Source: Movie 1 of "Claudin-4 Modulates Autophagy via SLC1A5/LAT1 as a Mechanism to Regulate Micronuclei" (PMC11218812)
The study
The authors raise or lower the tight-junction protein claudin-4 in human ovarian cancer cell lines and examine micronuclei (small DNA-containing bodies separate from the main nucleus, used as a sign of genome instability) and autophagy.

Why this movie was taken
It is one of four movies of the same field: Hoechst, GFP, mCherry and merge. This file is the Hoechst channel only, in greyscale, as a single panel; Hoechst stains DNA. According to the text, the cells are live OVCAR8 cells overexpressing claudin-4 and carrying the tandem reporter GFP-mCherry-LC3, which marks autophagosomes but is not visible in this channel. They were filmed by confocal microscopy in glass-bottom dishes. The paper says a micronucleus is in the imaged region. The movie has 30 frames of 91 by 91 pixels. The frame interval, total duration and scale are not given for the movie, and no drug treatment is stated for it.

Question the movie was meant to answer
How do the DNA-stained structures in this field, large and small, behave over time in position, shape and brightness?

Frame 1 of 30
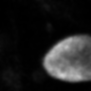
An OVCAR8 cell, an ovarian cancer cell engineered to overexpress claudin-4, holds its main genome in an interphase nucleus, part of which lies in this field. Hoechst binds the minor groove of AT-rich DNA, so its signal reports how much DNA is packed at each point. Chromatin is densest along the nuclear rim and in a few compact foci, as expected for heterochromatin held against the lamina. The dimmer interior probably includes nucleoli and more open chromatin. The smooth, unbroken outline and the absence of condensed chromosomes argue against mitosis or apoptotic fragmentation.

In other work, micronuclei arise when lagging chromosomes or fragments are left out of the main nucleus at mitotic exit and gain their own envelope. That envelope is often fragile, and its rupture can expose DNA to the cytosol, where LC3-marked autophagy may engulf it. The movie can test whether such a body stays put, moves, deforms or loses DNA signal.

Outside the nucleus, Hoechst marks only very faint patches: a small elongated one beyond the upper flank, a rounded one about 5 µm wide almost touching the lower flank, and a larger mottled one farther out. Hoechst alone does not rank them. In the companion recordings of this field, however, the rounded one is filled with mCherry-LC3, while GFP there is no higher than in the surrounding cytoplasm. Elsewhere, that pattern marks acidic autolysosomes (PMC4207750). It is therefore the best micronucleus candidate, although an autophagic body holding little or no DNA would look similar.

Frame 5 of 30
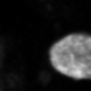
The nucleus retreats from the cytoplasm at its exposed end and changes shape while staying in interphase. Its pointed tip becomes blunter and its upper flank straightens over the five frames, a gradual deformation of the kind that cytoskeletal forces or nuclear rotation could produce. The faint cytoplasmic patches shift sideways with it, so much of that displacement is probably whole-cell movement or stage drift.

Inside, the broad dim centre gives way to finer chromatin texture, and a curved DNA-dense band seen by frame 3 becomes a short, sharp rod. This could be heterochromatin lining a fold in the envelope, but a tilting nucleus or changing focal plane could also expose it. It weakens my earlier reading of the dim interior as mainly nucleoli and open chromatin.

The micronucleus candidate follows the sideways shift but not the nucleus's rising lower flank, so it goes from nearly touching the nucleus to about 3 µm away. Two bodies that separate this readily are unlikely to be rigidly joined. The upper patch fades. The candidate persists and its weak Hoechst signal strengthens slightly, while mCherry-LC3 continues to fill it in the companion recording.

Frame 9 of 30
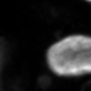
The nucleus narrows and its lower flank goes from convex to slightly concave, most clearly between frames 8 and 9, while its tip pushes back out. A faintly rimmed, dark-centred body appears beneath the hollow from frame 8. The companion GFP-LC3 recording shows this rim inside a larger, rounded, reporter-filled body, probably a neighbouring cell, whose edge closes on the lower flank as the hollow begins. Pressure from that body could therefore dent the nucleus, although cytoskeletal load would also fit. Chromatin along the hollow forms a bright band, probably lamina-associated heterochromatin seen edge-on. The internal rod fades by frame 8, and fine texture gives way to a dim core, so a changing optical section through a tilted or moving nucleus may explain much of this. A second DNA-bright object at the field's upper corner is probably a neighbouring nucleus, and a blurred DNA-stained body strengthens at the field edge beyond the nuclear tip, within the adjacent reporter-bright cell.

The micronucleus candidate stays intact and becomes brighter and better outlined. Its mCherry-LC3 signal in the companion recording rises by a similar proportion, which fits the body coming into focus. It now keeps a nearly steady distance from the nucleus. The upper patch has reappeared beside the nucleus, so its earlier fading was not a lasting loss.

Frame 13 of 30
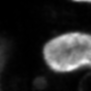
The nucleus bends further into a kidney shape while its genome stays in interphase. The hollow on its lower flank becomes more sharply curved from frame 10, and by frame 13 the flank beside it bulges. More of the rimmed, dark-centred body appears beneath this hollow. In the companion GFP-LC3 recording, the dark gap between its rim and the nucleus is filled by the larger rounded body, whose convex edge fits the hollow to within about a micrometre. This supports a neighbouring cell or similar body pressing on the envelope, but touching outlines in one plane do not show force.

Dense chromatin patches along the lower margin persist through the bending, both at the hollow and on the convex side. They are probably heterochromatin tethered to the lamina, so curvature alone does not explain them. A small DNA-poor spot near the tip, clearest in frames 10–11, blurs by 13, perhaps a nucleolus leaving focus. The faint upper patch now rests against the upper flank.

The micronucleus candidate remains round and intact, with a crisper outline and a brighter but still weak Hoechst signal; its mCherry-LC3 rises too, so focus may still contribute. It shares the nucleus's sideways shift, but the gap widens to about 4 µm as the nucleus's lower edge lifts, which argues against a rigid attachment.

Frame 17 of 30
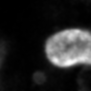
The nucleus eases partway out of its kidney shape while the whole field shifts upward. The hollow on its lower flank stays marked to frame 15, then loses much of its height, mostly between frames 15 and 16, but a shallow notch remains at 17. Partial recoil is what an elastic lamina would do when load changes. The rimmed body, now less evenly curved, comes closer to the nucleus. The larger rounded body around it in the companion GFP-LC3 recording rises with the flank and keeps meeting it, so pressure from there may have changed shape rather than ceased; cytoskeletal forces or a changed optical section fit as well.

The sharp chromatin band in the hollow spreads and merges with the neighbouring patch, perhaps because the lamina there is now cut more obliquely. Other dense patches persist, so the genome shows no condensation.

The micronucleus candidate rises about as far as the nucleus, keeping its round shape and weak, even Hoechst signal. The gap therefore stops widening noticeably, and shared drift explains most of its motion. A slight sideways divergence in frames 16–17 still suggests it is not rigidly attached. Nothing here shows rupture or DNA loss.

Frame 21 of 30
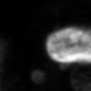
The nucleus flattens and pulls away from the micronucleus candidate while its genome stays in interphase. Its lower flank lifts more than its upper flank, fastest between frames 19 and 20, and the remaining hollow is nearly gone by 21. The upper margin begins to dip beside newly distinct, rounded chromatin-dense domains. Chromatin along the lower flank joins into one continuous bright band, probably lamina-associated heterochromatin compressed or seen more edge-on. Cytoskeletal squeezing, pressure from the adjoining body or a tilting nucleus could produce all of this.

From frame 18 a faint patch appears against the lower flank and persists. It may be a small nuclear bleb, an out-of-focus part of the nucleus or a cytoplasmic body; its origin is not visible, so I cannot call it a budding micronucleus.

The rimmed structure now shows broader, mottled weak signal inside the rounded body that GFP-LC3 fills in the companion recording. The nucleus of a neighbouring cell, cut above or below its middle, would fit.

The micronucleus candidate stays round and evenly stained, with no DNA loss: its Hoechst signal rises slightly while its mCherry-LC3 signal falls slightly, so focus alone no longer explains the staining. It rises less than the nuclear edge and separates slightly sideways by frame 21, to about 6 µm, further evidence against rigid attachment.

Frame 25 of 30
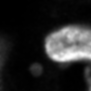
The micronucleus candidate moves independently and now approaches the nucleus, reversing the earlier widening of the gap. It rises about 3 µm, slowly at first and fastest between frames 24 and 25, while the nucleus's lower edge hardly moves after frame 22. Shared drift therefore cannot explain this motion; cytoplasmic flow or cytoskeletal transport probably carries it. It stays round and weakly, evenly stained, with no visible rupture or DNA loss.

The interphase nucleus bends again, less deeply than before: its lower flank hollows, most clearly from frame 23, and its upper margin swells outward, filling the earlier dip. The dense lower chromatin band follows the bend, as lamina-tethered heterochromatin would. Two DNA-poor interior regions persist, probably nucleoli, while the rounded domains blur and reshape.

The rimmed structure withdraws, faster after frame 23, and its edge brightens, as a neighbouring nucleus moving or turning through the optical section would. The rounded body containing it does not withdraw: in the companion GFP-LC3 recording that body stays beneath the hollow while its Hoechst signal near the flank disappears. Pressure on the envelope from this neighbour therefore remains possible even though the DNA-stained part has left. The faint patch stays beside the lower flank without separating.

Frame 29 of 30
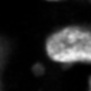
The nucleus begins to unbend a second time. The lower hollow holds through frame 26, then becomes shallower by frame 29, while the upper margin above it sinks. That coordinated shift fits a bent, elastic nucleus straightening as external or cytoskeletal load changes. Its upper margin is blurred while its lower one stays sharper, so tilt could contribute. The adjoining rounded body still meets the lower flank in the companion GFP-LC3 recording.

The lower heterochromatin band becomes patchier and dimmer in frames 28–29, and one DNA-poor region loses contrast. A dense domain beside the persisting DNA-poor region becomes rounder and more distinct, perhaps perinucleolar heterochromatin entering the optical section. Nothing suggests mitotic condensation.

The micronucleus candidate drifts slowly alongside the nuclear tip with little vertical change, so its earlier approach has largely stopped. Its outline becomes slightly angular, but it stays intact. From frame 27 to 29 its Hoechst signal falls by about a seventh; its mCherry-LC3 signal falls by a similar share and the nucleus dims a little, so a focal change is more likely than DNA loss.

The faint patch remains against the lower flank, clearer in frames 28–29, without visibly separating. The rimmed structure has mostly left the field, and a neighbouring nucleus probably enters at the upper edge.

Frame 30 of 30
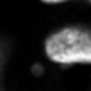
The nucleus flattens slightly further while its genome stays in interphase. Its lower flank is now almost straight and its upper margin sinks a little more, continuing the unbending. The heterochromatin band along the lower flank is bright and continuous again, so its dimming in frames 28–29 was temporary and probably optical rather than decompaction. The dense internal domain loses its round form and becomes a curved, lobed cluster beside the persisting DNA-poor region, probably a nucleolus; chromatin movement or a shifted optical section could explain this.

The micronucleus candidate barely moves and looks round again, so the angular outline I noted was not a lasting deformation. It ends the movie intact, about 4 µm from the nucleus and weakly stained, with no visible rupture, fusion or clear DNA loss. In the companion recordings it is still filled with mCherry-LC3 and has less GFP than the surrounding cytoplasm, so the autophagy reporter has probably been in an acidic compartment there throughout.

The faint patch still abuts the lower flank without detaching. The DNA-bright body at the upper edge enters further while this nucleus stays nearly in place, supporting a neighbouring nucleus moving independently.

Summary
An OVCAR8 cell keeps its main genome in an interphase nucleus and, most likely, a little DNA in a separate body that also holds the autophagy reporter. The lamina and its tethered heterochromatin give the nucleus shape and elasticity; cytoskeletal load, an adjoining body, or both probably deform it. The companion merge has a 5 µm scale bar and a counter without units, so times are frame numbers.

The nucleus changes from a tapered oval (frame 1) to a narrower body hollowed on its lower flank (9–15). The hollow partly relaxes by 17 and is nearly gone by 21; a shallower one forms at 23–26 and is nearly straight by 30. Dense chromatin on the lower flank goes from patches to an almost continuous band, without mitotic condensation or fragmentation.

The micronucleus candidate, about 5 µm wide, is barely detectable in frame 1 and well outlined from 9. It shares the nucleus's sideways drift, but the gap opens from near contact to about 6 µm at 21, then closes to about 4 µm by 25. It ends separate and intact. From 18 a faint patch abuts the lower flank. Neighbouring DNA-stained bodies, probably nuclei, enter and leave the field.

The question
The movie answers it partly. The large nucleus bends twice, the second time less deeply, and ends about a quarter thinner through its thickest part (roughly 19 to 14 µm), less so near the tip. The small body stays round, nearly constant in size and evenly stained, and its changing distance from the nucleus argues against rigid attachment. It shows no visible rupture, fusion or clear DNA loss. Its Hoechst signal rises about fourfold by 27, far more than the nucleus's. Until about 13 its mCherry-LC3 brightens too, which fits focus; afterwards mCherry declines while Hoechst still rises, so dye uptake, changing pH or changing DNA accessibility must be considered. One optical plane cannot exclude a thin bridge, tilt or focal drift, and one field without a control cannot show an effect of claudin-4.

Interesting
First, chromatin concentrates along the lower flank, from about 1.2 times the upper flank's signal at the start to 1.8 times at the end. In the companion GFP-LC3 recording, a rounded body, probably a neighbouring cell, meets this flank from about frame 9 onward. Contact could compact or stiffen that side, or tilt could cut the envelope edge-on. In other work, claudin-4 overexpression reduced nuclear lamin B1 and increased perinuclear F-actin (PMC11705808), which might also affect deformability. Confidence is high for the asymmetry, low for the cause. Z-stacks with lamin, H3K9me3 and membrane labels, with and without actin inhibitors, would test it.

Second, the micronucleus candidate is weakly Hoechst-stained, filled with mCherry-LC3 and low in GFP throughout much of the movie. That pattern marks acidic autolysosomes (PMC4207750), and micronuclei inside LC3-positive acidic vesicles are reported in mouse fibroblasts (PMC10112964). Acidity also dims DNA-bound Hoechst (PMC7674423), so weak staining need not mean little DNA. Yet it does not visibly shrink or lose DNA signal for good, so degradation is not shown, and a large autolysosome without a micronucleus remains possible. Confidence is high for the signals, moderate for acidity, low for DNA content. H2B, lamin B1, LAMP1 and a lysosomal pH block would separate these.

Third, the faint patch stays against the nucleus from 18 to 30 without detaching. It could be a bleb, a second micronucleus or out-of-focus nucleus. Confidence is moderate that it is real, low for identity. Longer three-dimensional imaging with lamin and H2B would test continuity and budding.

